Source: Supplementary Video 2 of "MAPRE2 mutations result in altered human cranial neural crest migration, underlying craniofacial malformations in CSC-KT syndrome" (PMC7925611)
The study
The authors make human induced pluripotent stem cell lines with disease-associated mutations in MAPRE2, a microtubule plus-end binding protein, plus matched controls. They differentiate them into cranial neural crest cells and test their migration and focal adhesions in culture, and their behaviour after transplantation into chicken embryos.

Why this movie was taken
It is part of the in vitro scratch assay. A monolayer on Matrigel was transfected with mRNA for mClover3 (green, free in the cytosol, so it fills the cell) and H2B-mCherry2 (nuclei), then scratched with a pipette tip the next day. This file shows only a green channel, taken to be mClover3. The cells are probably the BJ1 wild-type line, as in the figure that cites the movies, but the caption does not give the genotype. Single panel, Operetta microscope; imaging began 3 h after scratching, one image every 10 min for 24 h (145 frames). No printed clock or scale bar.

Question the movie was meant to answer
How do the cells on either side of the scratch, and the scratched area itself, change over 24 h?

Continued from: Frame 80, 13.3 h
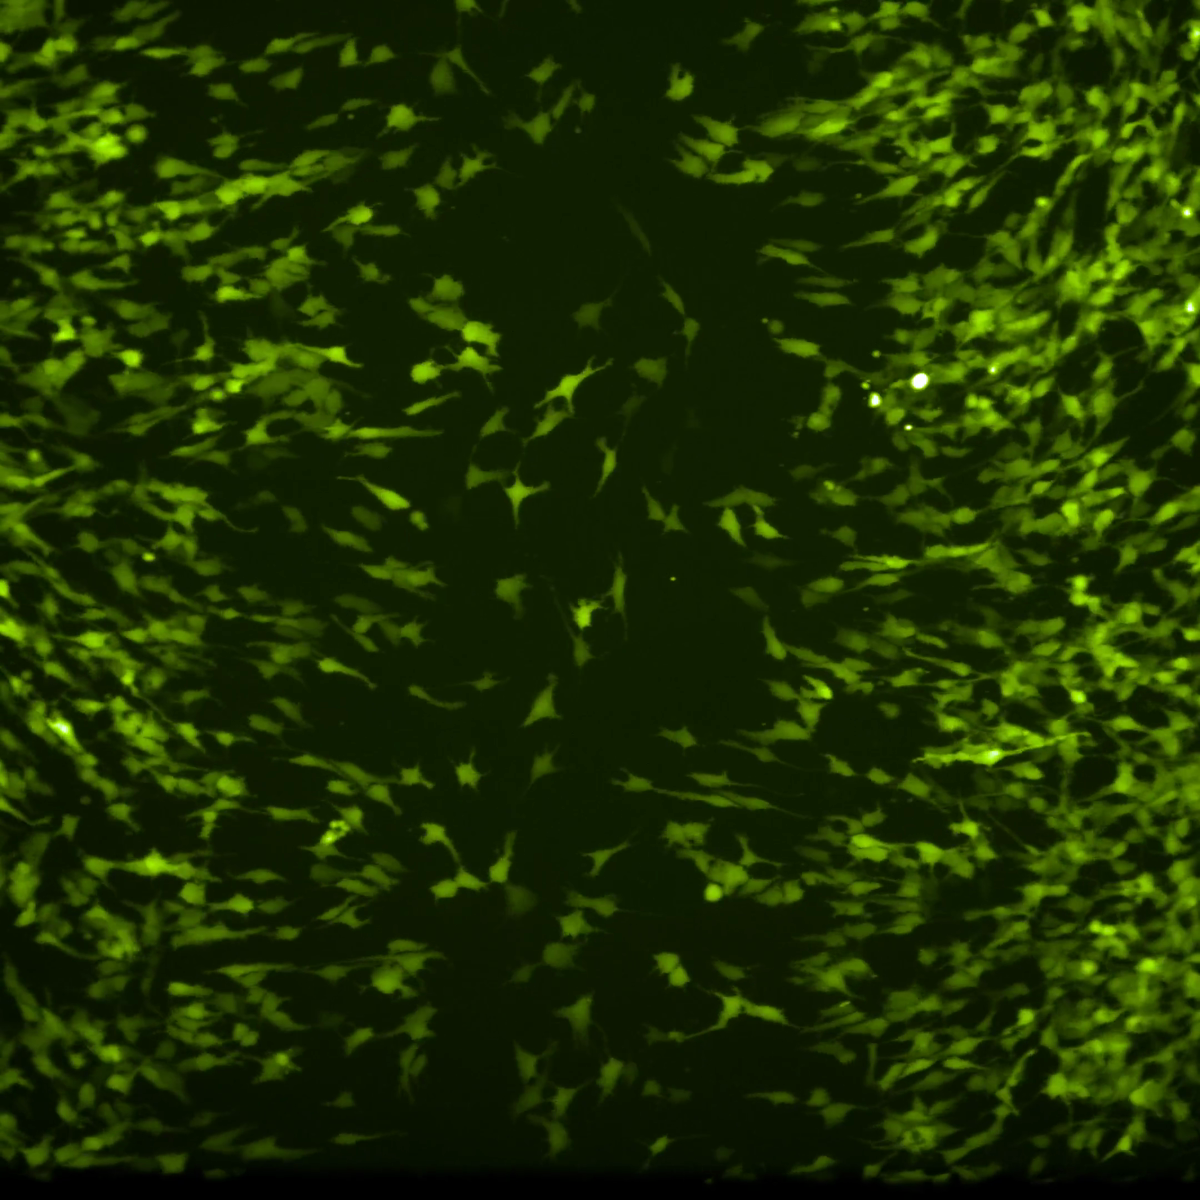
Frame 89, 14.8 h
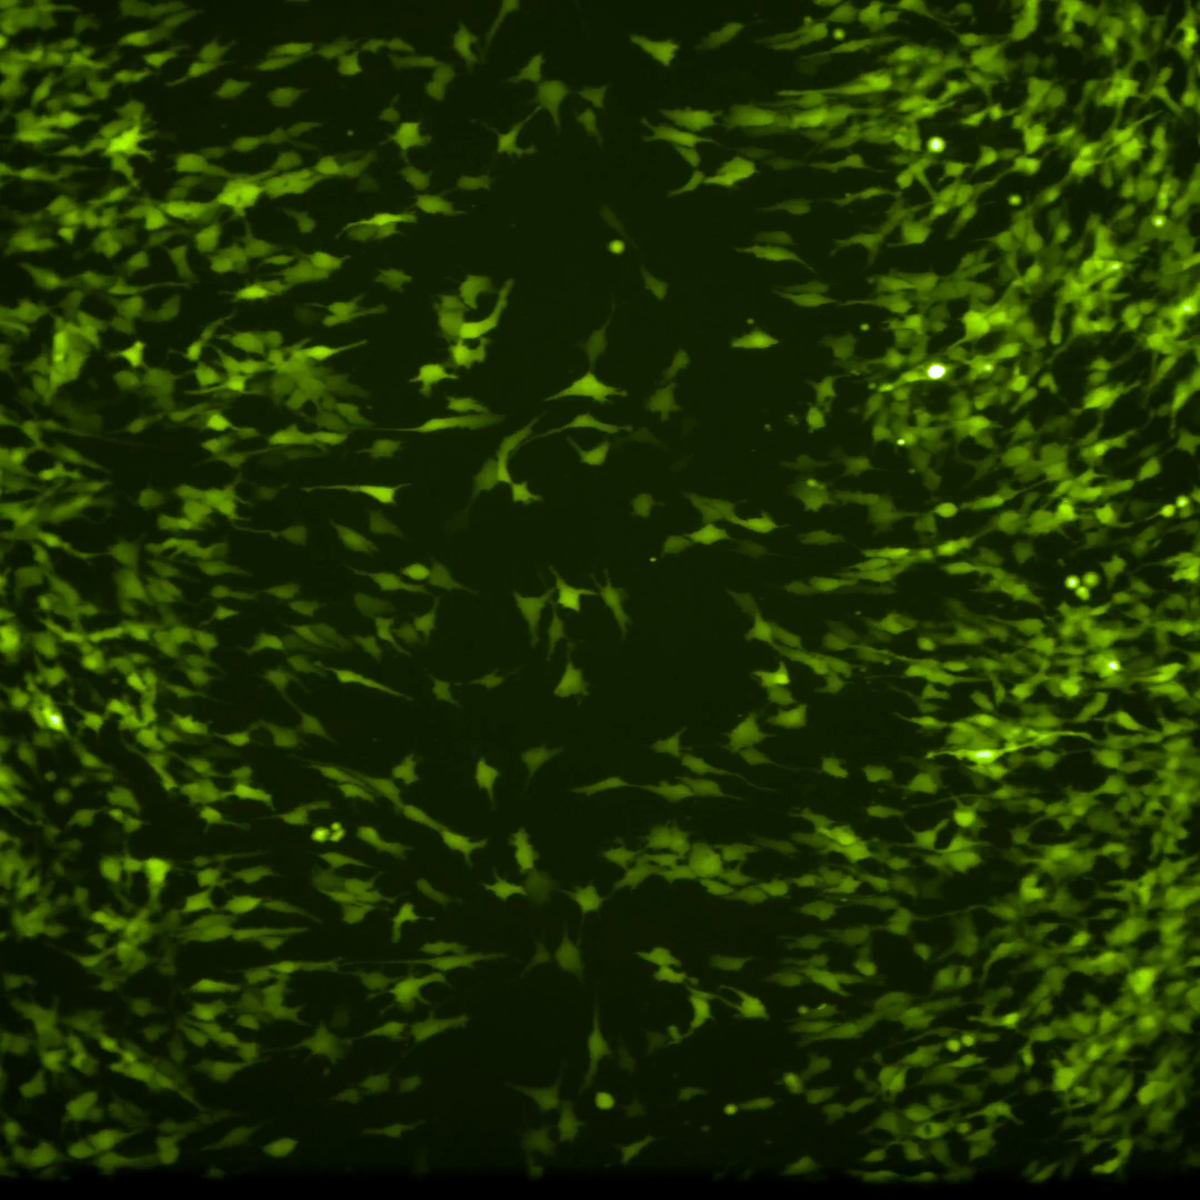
The neural crest cells are filling the wound through both migration and division. Cells from the right margin press inward: a lone spread cell moves ahead of the upper front, a mid-height trio shifts as a loose group, and the lower cluster stretches toward mid-gap explorers. On the lower left, cells align as a diagonal stream. The lower wound is thus again nearly spanned by loosely spaced cells, while the upper wound stays sparse.

A star-shaped explorer left of mid-gap rounds by 13.8 h, stays round through 14.3 h, forms a doublet at 14.4 h and gives way to spread cells by 14.8 h, supporting mitosis. Its crawling pauses for roughly an hour, but division adds a cell inside the wound. The upper-left cluster, by contrast, stays joined with little advance, so contact still holds some cells back.

Deep in the right layer, a bright cell pulls in its processes, rounds by 14.6 h and splits into two equal bodies by 14.8 h, probably a division; a third round body that lies against it only from 14.6 h makes the group look fragmented. One older apoptotic body vanishes between 14.3 and 14.4 h; such abrupt loss suggests detachment more than engulfment.

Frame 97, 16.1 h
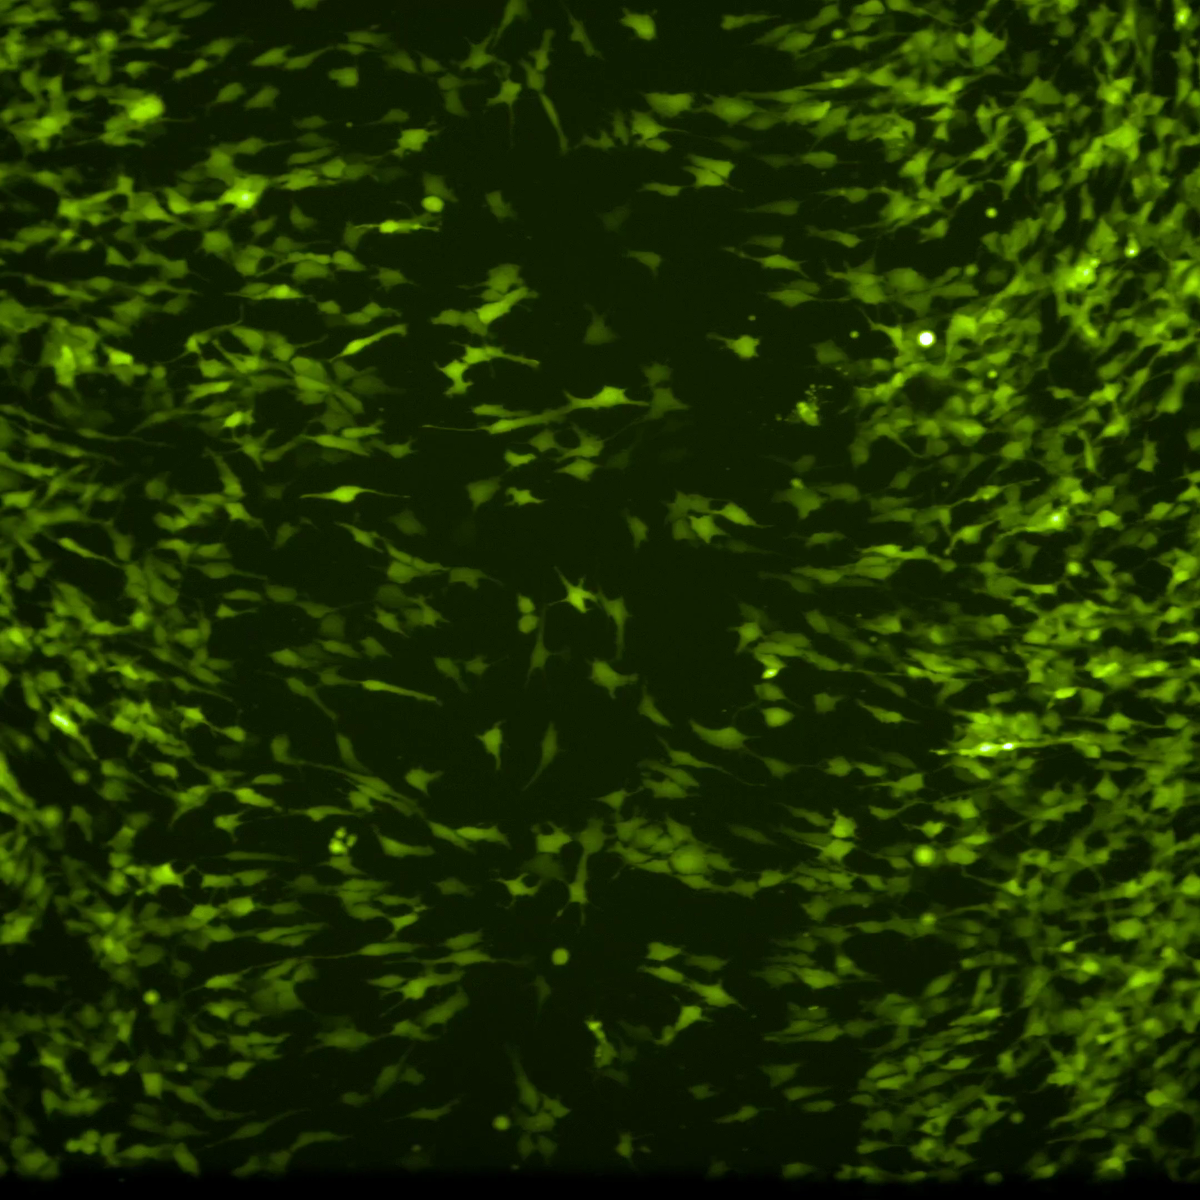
The neural crest cells have rebuilt the lower bridge: right-hand cells stretch inward and meet the lower-left explorers, so loosely touching cells again cross the wound. Higher up, mid-gap cells that lay at varied angles now form a loose string pointing largely across it, the leftmost spindle trailing a long process. The long-stalled upper-left cluster loosens into two groups, the lower one sending a process into open space; contact therefore delayed these cells without permanently trapping them.

Division adds cells on both sides of the left front. Within the layer, a cell rounds by 15.4 h and is a doublet at 15.6 h; its neighbour follows by 15.9 h. A mid-gap explorer rounds by 15.9 h and is a doublet at 16.1 h. Two other round cells, at the upper left front and in the lower gap, may be entering mitosis. Deep in the right layer, the two sister bodies flatten by about 15.3 h, which supports division, while the round body beside them stays round and may be dead.

At the right front, one cell becomes granular and ringed by small fragments, suggesting apoptosis, so death partly offsets the gain.

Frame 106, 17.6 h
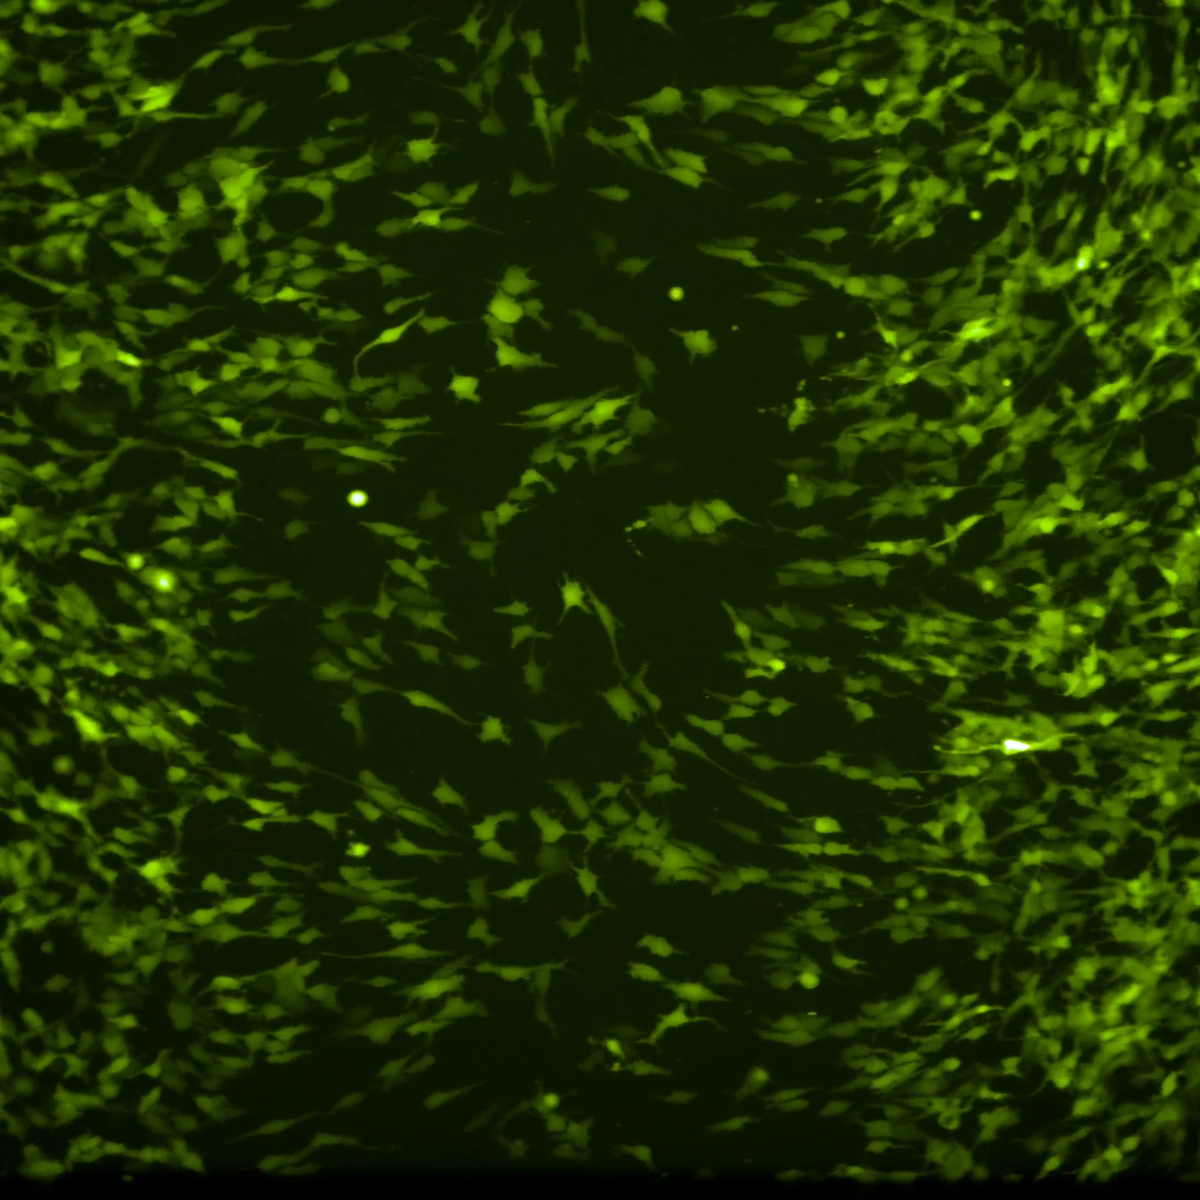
The neural crest cells are filling the gap from within: explorers there divide and spread while others trickle in. The mid-gap doublet becomes two spread cells, confirming division. Below the mid-gap string, a cell rounds by 16.4 h, is a doublet at 16.8 h and is no longer distinct by 17.1 h, so this pause is well under an hour.

Migration continues unevenly. On the right, a star-shaped leader gains about a cell length, while the upper-left cluster sheds a cell that now stands apart, again showing that contact is reversible. The central explorers link by long processes into a string reaching the lower bridge, which persists.

A spindle ahead of the left margin keeps its shape through 17.1 h, then retracts and is round by 17.6 h, probably entering mitosis, though early death is possible. An explorer near the right-hand mid-gap group is replaced by fragments by about 17.1 h, suggesting apoptosis. Two blurred round bodies appear abruptly over the left layer, probably detached cells.

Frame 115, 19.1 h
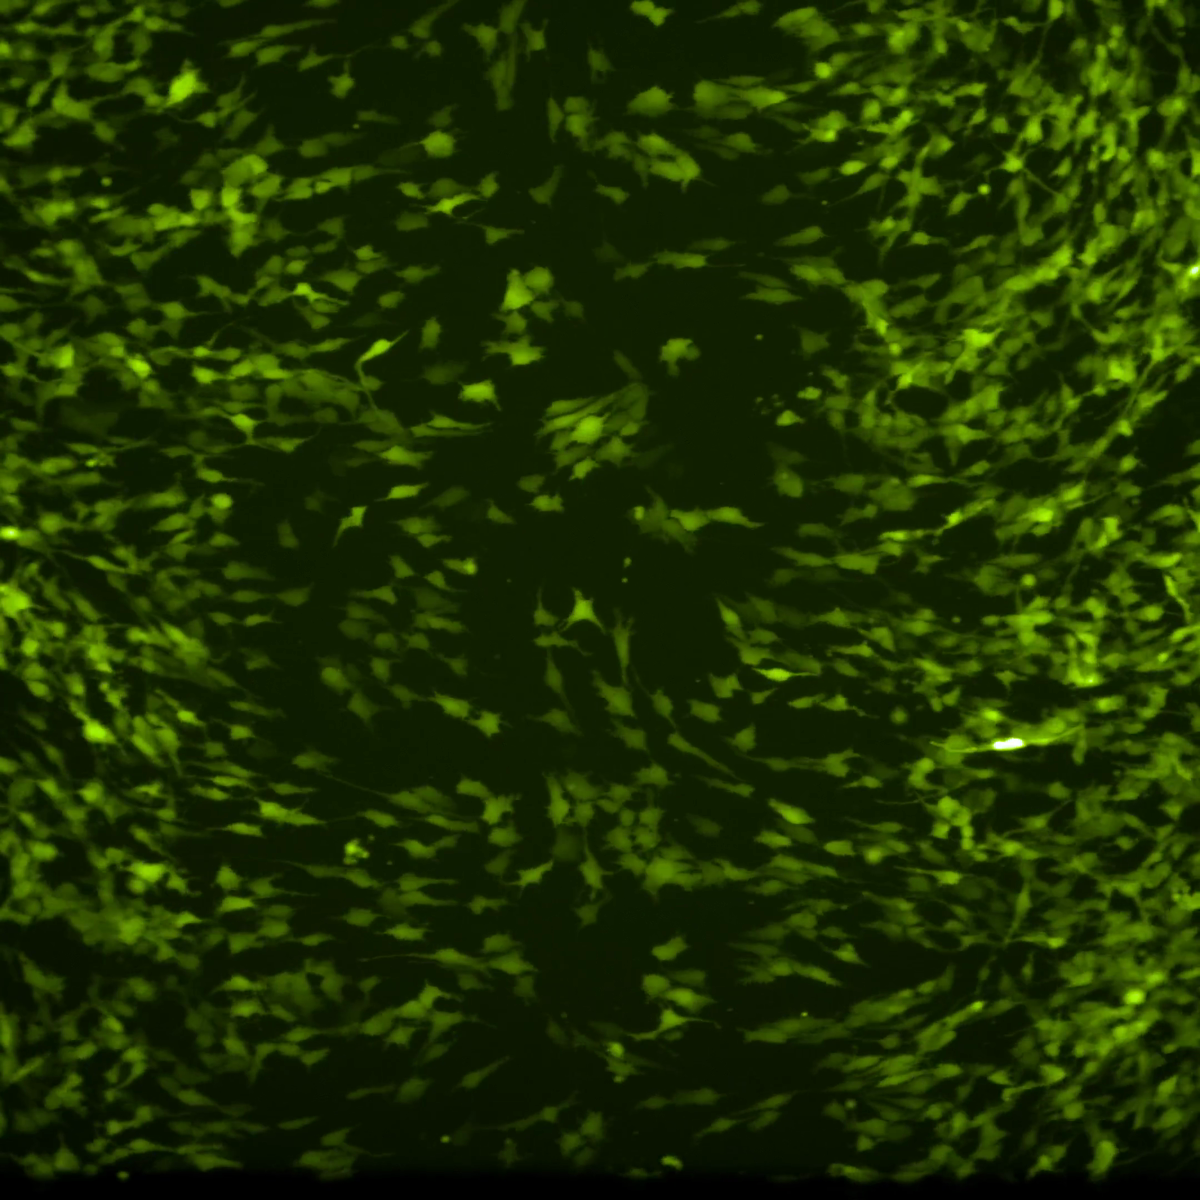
The neural crest cells keep filling the gap mainly by local division and rearrangement, with little further advance of the packed fronts. The spindle that had rounded ahead of the left margin becomes a doublet by 17.8 h, and its daughters are flattening by 18.1 h and elongated by 18.5 h, so it was dividing rather than dying. At the top of the gap, another cell rounds by 18.6 h, is a doublet at 18.8 h and has lost that shape by 19.1 h, probably a second division.

Contacts still pull cells into groups. The mid-gap string draws together into a compact, fan-like cluster, while the diagonal string below it breaks into separate cells; adhesion or co-attraction probably competes with dispersal here. Lower-right cells stretch across the wound and the lower bridge persists, but pockets of upper and middle gap hold no labelled cells.

At the left end of the diagonal string, a spread cell breaks into lobes at 17.8–18.0 h and then shrinks to a bright body that never splits or re-spreads, suggesting apoptosis. The blurred bodies over the left layer are gone by 17.8 h, supporting detached, floating cells.

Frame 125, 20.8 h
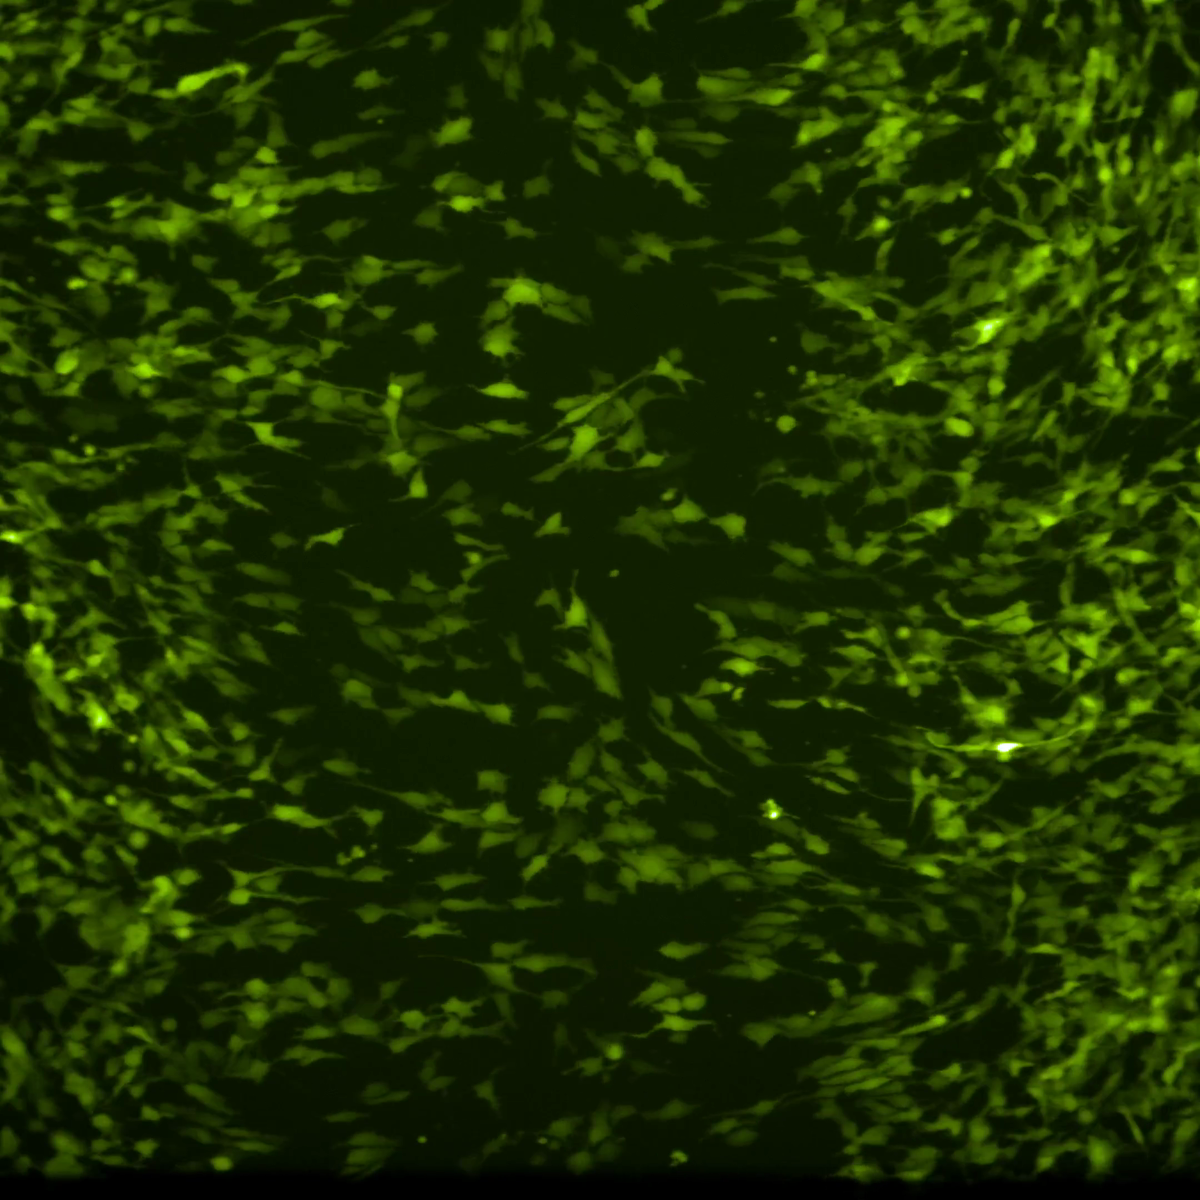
The neural crest cells are still filling the wound through local rearrangement and division, while the packed fronts gain little. The compact mid-gap cluster opens into long spindles, one touching a neighbour that has itself spread from a lobed shape, so its contraction was temporary. On the left, the spindle with the long process shifts about a cell length along the wound, with its body moving toward the process and the cells there. Motility is thus intact, but its direction is again set partly by contacts, perhaps through adhesion or traction.

A leader at the right front becomes compact by 20.0 h, is a doublet at 20.3–20.5 h and gives way to spread cells by 20.8 h, supporting mitosis. Lower-gap cells round and re-spread similarly, probably dividing.

Just below that leader, a star-shaped cell is replaced by small bright bodies by 19.5 h that persist, suggesting apoptosis. Higher on this front, where a cell had turned granular, a compact body stays unspread and undivided beside scattering fragments, so it is probably part of that dying cell. Pockets in the upper and middle gap still hold no labelled cells.

